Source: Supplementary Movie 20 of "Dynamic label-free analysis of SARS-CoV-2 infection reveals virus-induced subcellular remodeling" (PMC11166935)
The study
The authors film living cells by holotomographic microscopy, which maps refractive index without dyes, and use machine learning to follow nuclei, nucleoli, lipid droplets and mitochondria during infection.

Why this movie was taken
It is a high-frequency time-lapse made to follow infected cells more finely than the study's usual one image per 12 min. Cells are human U2OS expressing ACE2, the virus receptor, infected with the Wuhan strain (label "U2OS - Wuhan"; one supplementary list calls this movie uninfected, but the label and main text say infected). Single grey panel, no fluorescence or masks: brighter means higher refractive index. Lipid droplets have a high index; Golgi, endoplasmic reticulum and cytoskeleton are not detected by this method. The paper's images are maximum projections over about 8 µm in depth. One image every 2 min; printed clock 00:00 to 31:36 (h:min); many file frames may be repeats. Imaging generally began about 3 h after infection; whether the clock counts from then is not stated. Scale bar 20 µm.

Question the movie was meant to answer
How do the cells and their lipid droplets change over time after infection, and how are any changes related in time?

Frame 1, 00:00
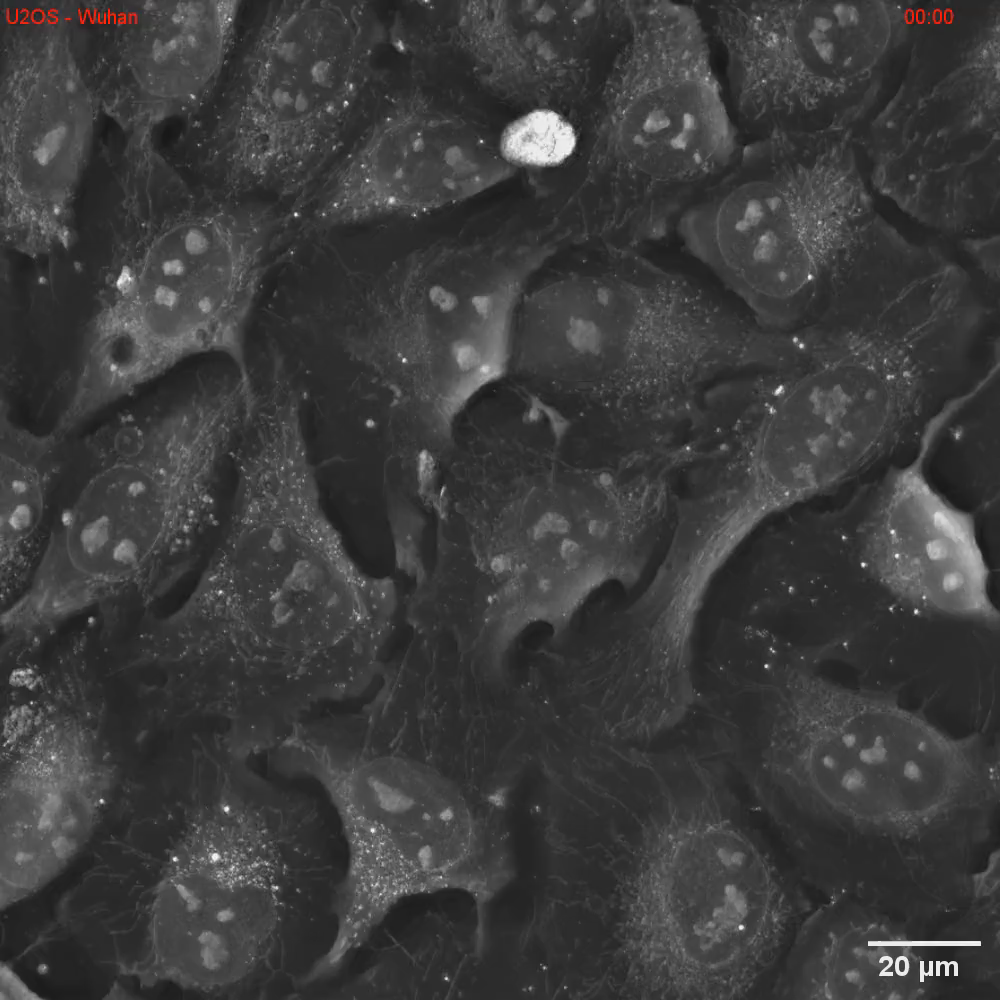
These are human U2OS osteosarcoma cells, flat and adherent, made permissive by ACE2, which the viral spike binds to enter. SARS-CoV-2 then translates its RNA in the cytoplasm and remodels endoplasmic reticulum into replication compartments. That demands membrane lipid and energy, drawing in lipid droplets, which store neutral fat, and mitochondria, which can burn it. Spike reaching the surface of infected cells can also fuse them with ACE2-bearing neighbours into syncytia. The movie asks when droplets and cell shape change, and in what order; the virus and the endoplasmic reticulum are not detected here.

At the start, most cells look healthy: they are well spread in a nearly continuous layer, with smooth oval nuclei holding several dense, RNA- and protein-rich nucleoli. Fine threads around the nuclei are probably mitochondria, and the small, very dense dots are probably lipid droplets, sparse in some cells and clustered beside the nucleus in others. In the close-up, two nuclei lie close together, but a thick ridge of cytoplasm and a sharp edge suggest separate, overlapping cells. One compact, extremely dense body, smaller than a nucleus, is probably a dead cell's remnant. Nothing yet shows which cells are infected, so this is the baseline, early in infection if imaging began at the usual time.

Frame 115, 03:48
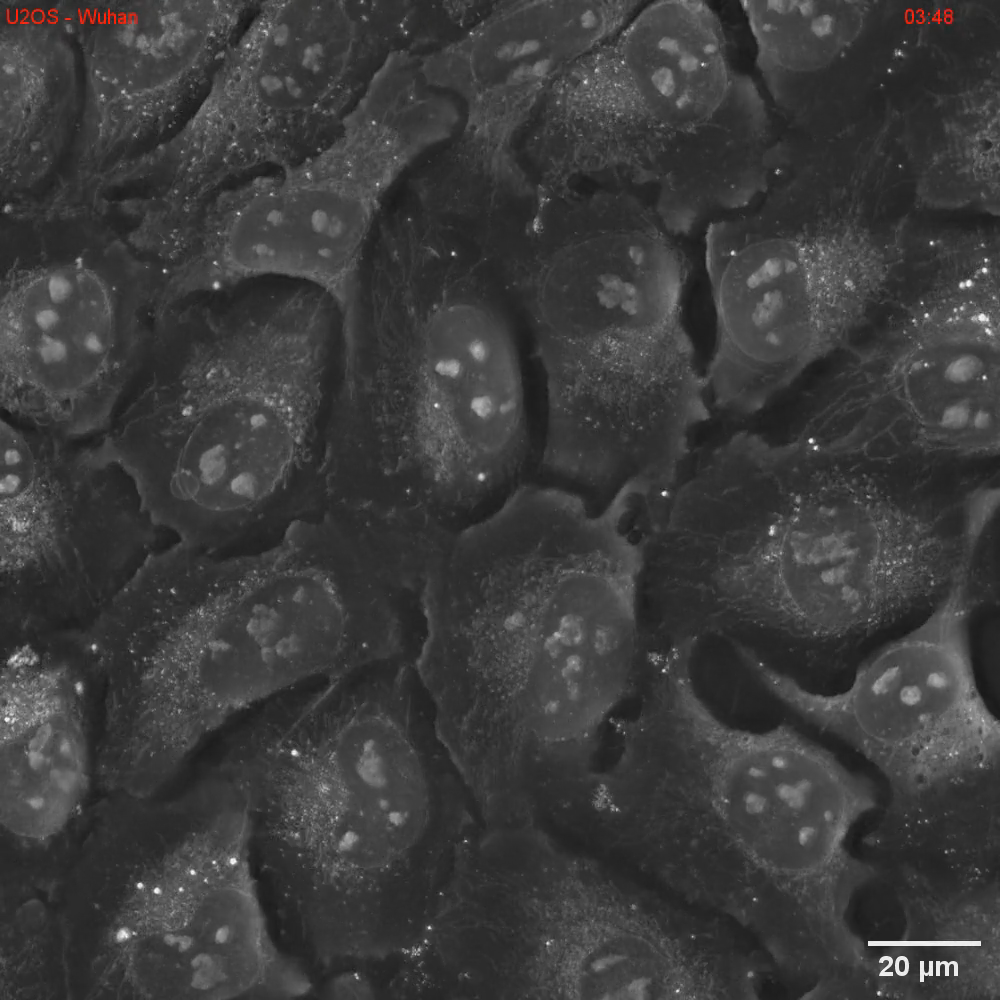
The cells are still behaving as a healthy, motile layer. They crawl, change neighbours and flatten, with broad, scalloped margins that are probably actin-driven lamellipodia, although actin itself is not detected here. In the close-up, the cell with the thick ridge keeps its nucleus against that edge until about 02:32, then thins out as it spreads. A clear gap now separates it from its former neighbour, which supports two overlapping cells rather than a syncytium. The cell above it also reshapes, its margin bowing around the spreading cells.

Nuclei remain smooth, with distinct nucleoli, and no fusion or widespread rounding is evident. Droplets remain sparse in most cells and clustered in a few, with no layer-wide build-up; the droplet-rich cell at the margin has largely moved into view. Infection may already be under way, but it has not visibly changed droplets or cell architecture. The very dense body stays compact, then disappears between 02:32 and 03:12, probably having detached, which fits a loosely attached dead cell.

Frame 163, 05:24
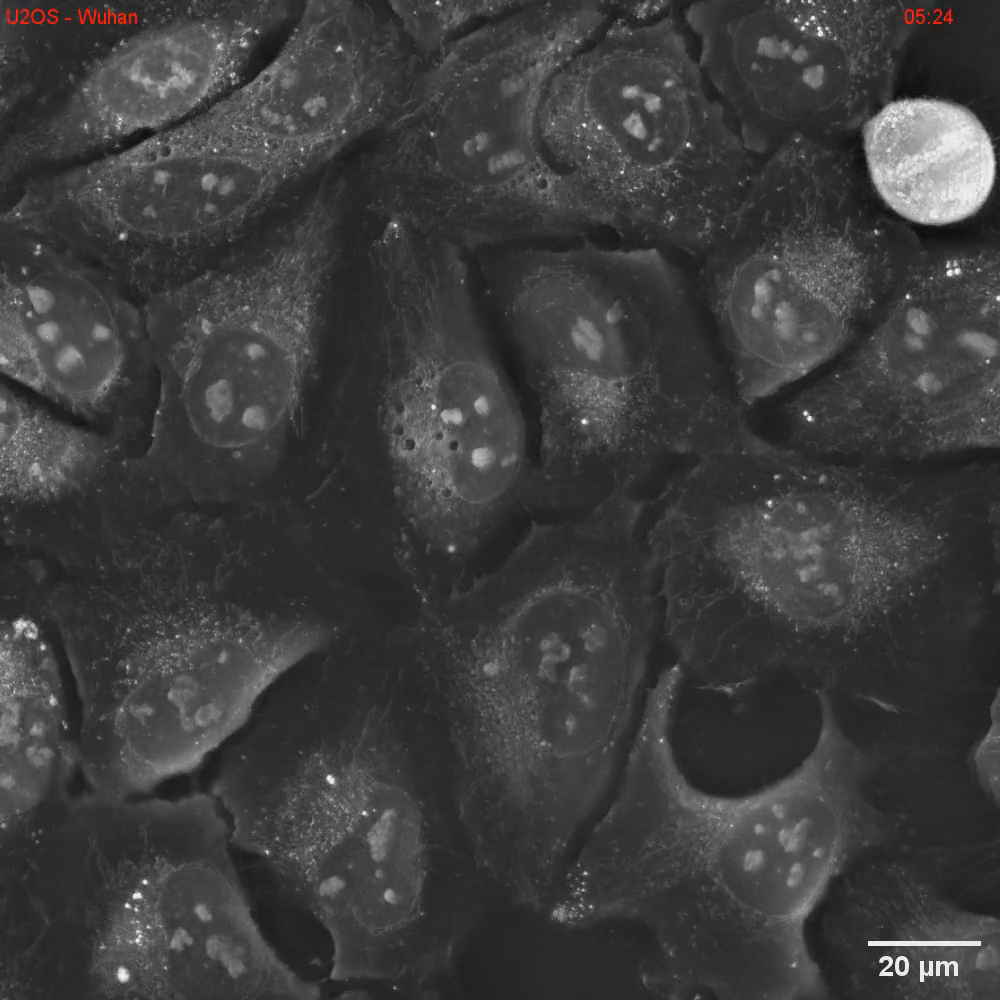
Cells in the layer are still growing and crawling, and at least one is probably dividing. A rounded, dense cell about 23 µm wide has come into view at the right margin by 05:08, with fine fibres at its edge. By 05:24 a straight band crosses its middle, which fits a metaphase plate better than a shrunken dying cell, though neither division nor chromosomes are confirmed. Near the lower edge, another cell appears to round up between 04:04 and 04:20, then leaves view, so its fate is unknown.

From about 04:36, clear, low-index vacuoles become prominent in a few cells, including the central one beside its nucleus. They are probably fluid-filled endosomes or macropinosomes; infection could cause them, but so could ordinary uptake or stress. Two nuclei at upper left now lie close with no distinct boundary between them, so fusion or overlap are both possible. Droplets show no layer-wide change, so vacuolation, if infection-related, precedes any obvious droplet response.

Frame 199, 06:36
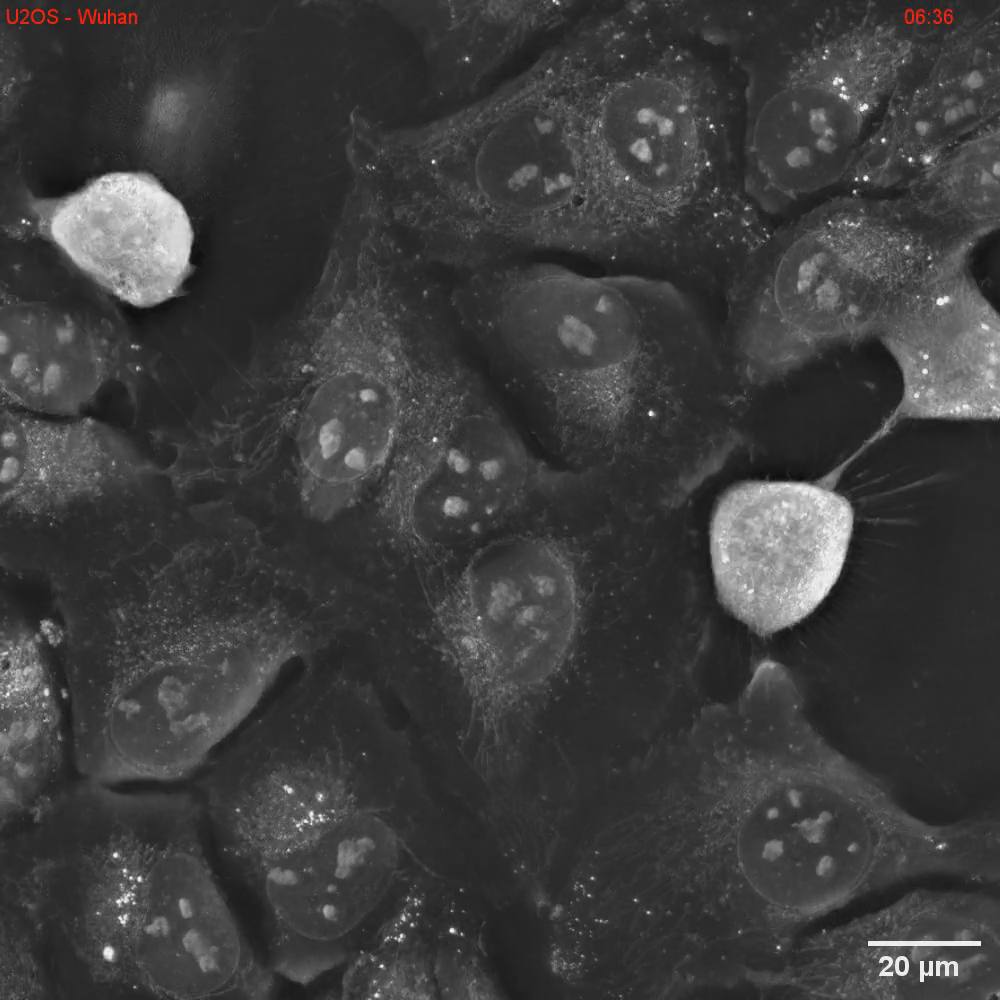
Neighbouring cells probably begin to fuse while others enter division, and together these explain the rounding and gaps better than cell death does. The earlier rounded cell was dividing: by 05:32 it is two daughters with chromosome bands, which then quickly reflatten. At upper left, another cell condenses its chromatin by 06:00 and rounds up by about 06:20, baring substrate, as expected at mitotic entry. The cell beside it holds the two close nuclei in one granular, vacuole-rich cytoplasm with no edge between them. At 06:32 its margin runs into the mitotic ball through a bridge; within the next 4 minutes the whole cell snaps off the substrate into one compact body. Merging with a tense, rounded cell could pull it loose, but detachment alone is also possible.

The right-central cell contracts, partly respreads, then becomes a dense ball on taut retraction fibres between 06:24 and 06:36. Its nuclear outline dissolves, which fits mitotic rounding better than early cytopathic effect.

The sharp cleft between the paired nuclei at upper centre disappears between 06:04 and 06:20, and three central nuclei have drawn together without clear edges. Spike-driven fusion is likely, though overlap remains possible. The central vacuoles vanish while the two-nucleus cell keeps its own, so they are not a simple infection marker. Droplets remain locally clustered, so probable fusion precedes any layer-wide droplet rise.

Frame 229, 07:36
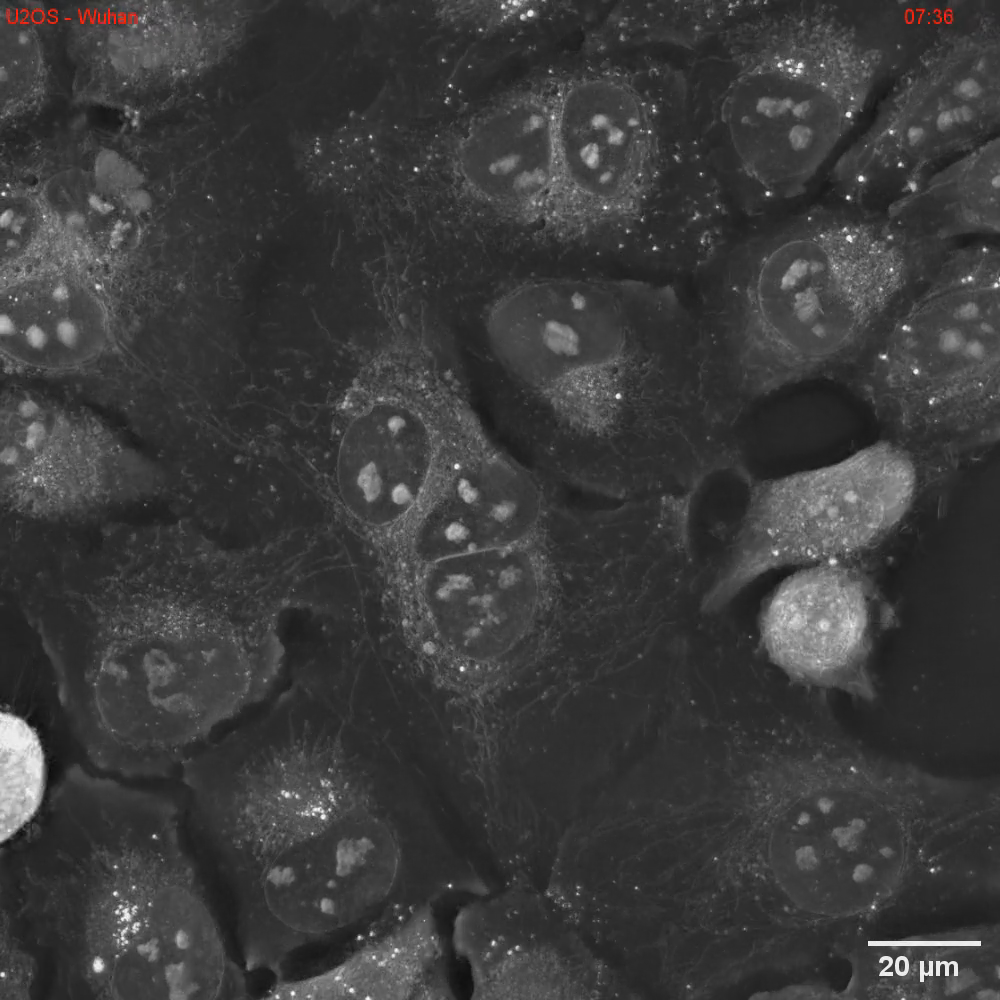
Cells keep dividing beside the first syncytia, and one dividing cell has probably merged with its neighbour before finishing. The right-central ball aligns its chromosomes in a metaphase plate by 06:48, separates them by 06:56 and is two daughters by 07:04. These stay joined by a narrow bridge, probably the midbody, as nucleoli reappear; one respreads faster than its sister.

At upper left, the collapsed body is joined at 06:40 through a neck to one small round daughter with a chromosome band, and no second free daughter is seen. The large body respreads by about 07:12, again showing nuclei with nucleoli around a granular centre. At the foot of the neck it now holds a smooth, lobed body without nucleoli. The free daughter's re-forming nucleus looks equally smooth and lobed, so this body is probably its sister's nucleus, rebuilt inside the fused cell; DNA is not stained, so this is an inference. The respreading largely closes that gap.

Fusion is now better supported elsewhere too. The three central nuclei have packed together within one continuous collar of granular cytoplasm, the lower two pressed along a straight seam, and the upper-centre pair has also closed up. In other syncytia, microtubule motors gather nuclei this way. Droplets remain locally clustered, so probable fusion precedes any layer-wide droplet change.

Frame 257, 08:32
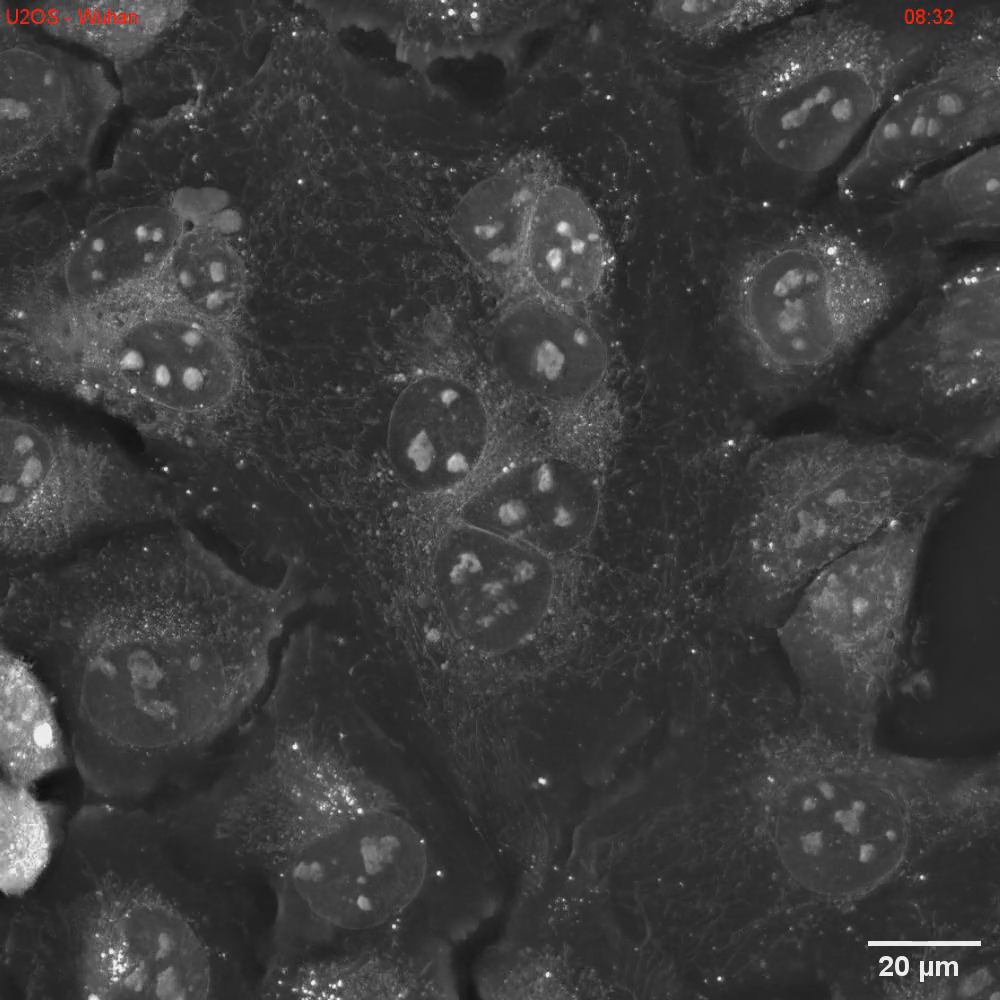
Spike-driven fusion is now the best explanation for the growing multinucleated cell, which has probably taken in another cell. At 07:36 the single-nucleus cell between the upper pair and the central trio still had a clear margin; most of it is lost by 07:44, as expected if membranes merge. Its nucleus and the upper pair then draw in more slowly, so by 08:32 six nuclei form a chain in apparently continuous granular cytoplasm. Failed division cannot explain recruitment of a separate cell, though overlap is not fully excluded. Microtubule motors probably pull the nuclei together. At upper left, three nuclei around one granular centre may be a second syncytium.

Division continues alongside: the dense left-margin cell shows a metaphase-like plate at 07:52, two bands at 08:04 and two daughters by about 08:16, while the right-central sisters respread. The nuclei in the chain keep smooth outlines and distinct nucleoli, and droplets remain locally clustered, so fusion still precedes any obvious layer-wide droplet rise or cell death.

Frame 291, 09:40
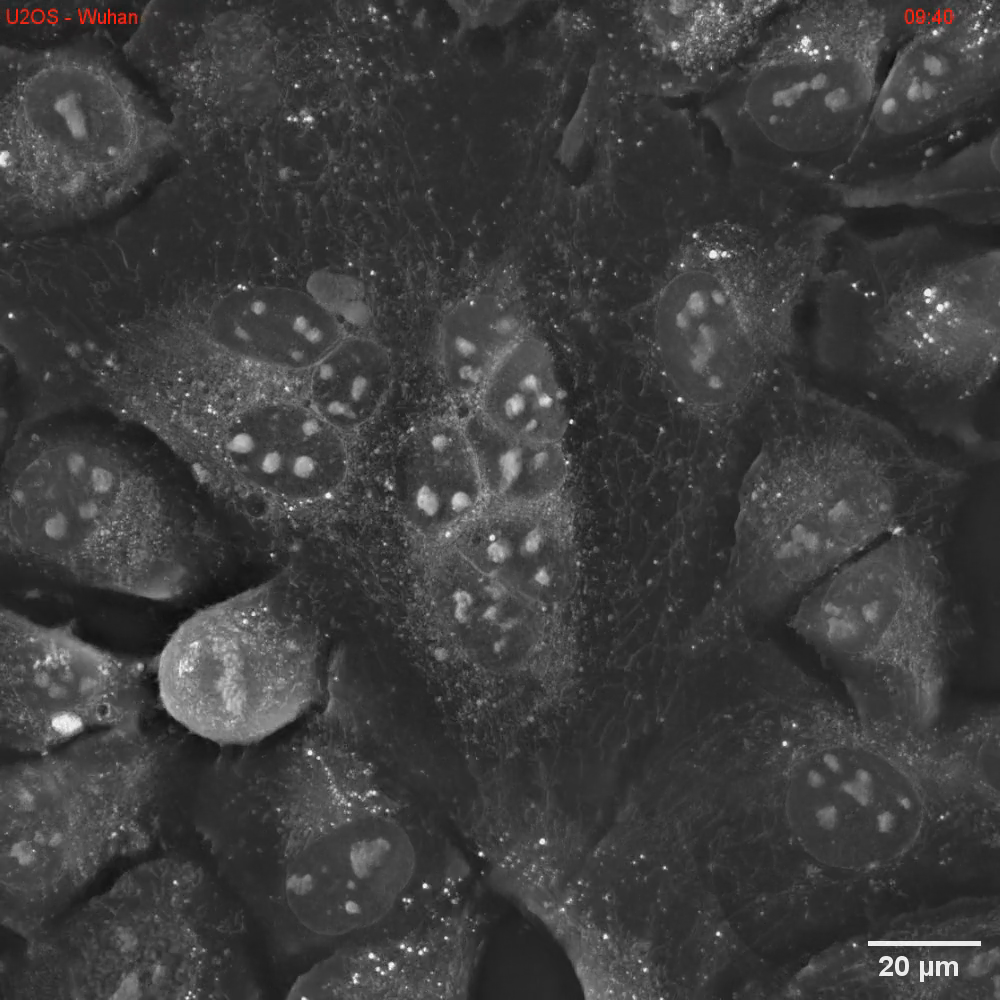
The syncytium is now organising its contents: its six nuclei steadily close from a loose chain into a tight, partly overlapping cluster, probably pulled together by dynein along shared microtubules. Dense granular cytoplasm gathers around them, while a thin, thread-rich periphery stays spread. The three-nucleus cell at its left moves in too, narrowing the gap between the nuclei from roughly 25 µm to about 10 µm, with no clear margin visible between the two groups. It carries along the smooth, lobed body without nucleoli that appeared where it met the dividing cell. The single nucleus on the right also shifts inward and elongates. Both groups may be joining, but movement alone does not prove that their membranes have fused.

Beside this, a flat single-nucleus cell enters mitosis. Its nucleoli fade by 09:04, it rounds up with thread-like chromosomes by 09:20, and it forms a metaphase plate by 09:28, still unseparated at 09:40. The left-margin daughters have meanwhile respread. Fine granules are evident around the three-nucleus group, but large droplets show no layer-wide rise, so nuclear clustering still comes first.

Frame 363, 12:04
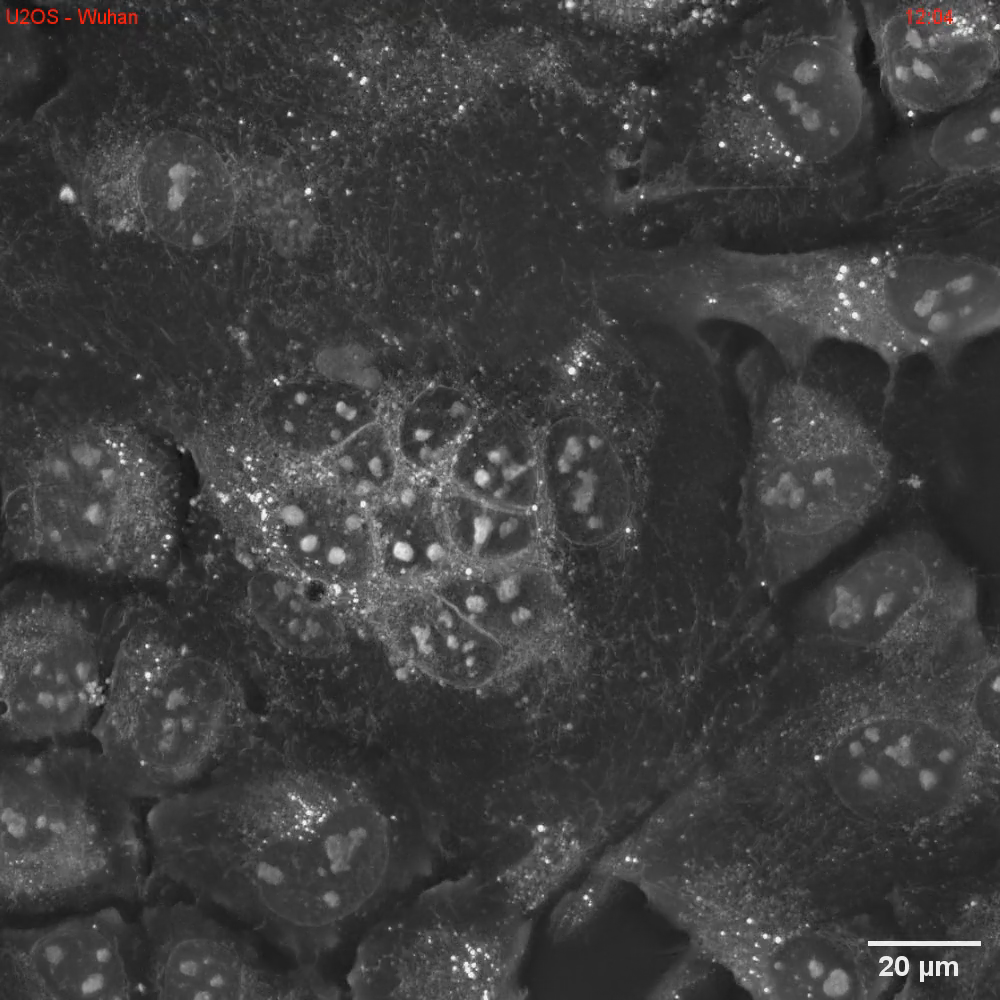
The syncytium is recruiting its neighbours, and its first clear droplet rise follows. The three-nucleus group closes against the six by 10:28, making nine nuclei in one granular mass with no margin between them, so fusion is now more likely than simple contact. The single nucleus on the right takes longer, abutting the cluster only by about 12:04.

The metaphase cell has divided by 10:04, and its daughters' fates diverge. One stays separate with a distinct edge; the other flattens against the syncytium, and its nucleus lies beside the cluster by 12:04 without a clear boundary. It has probably fused, giving up to eleven nuclei, though overlap is possible.

From 10:28, bright droplet-like dots multiply on the syncytium's left flank, after most nuclei have gathered. Fusion and inward transport could simply pool existing droplets, but the unfused cell to its left also gains dots, suggesting some new lipid storage. Many other cells show little change. Nuclei remain smooth, with dense nucleoli, so the syncytium still looks alive.

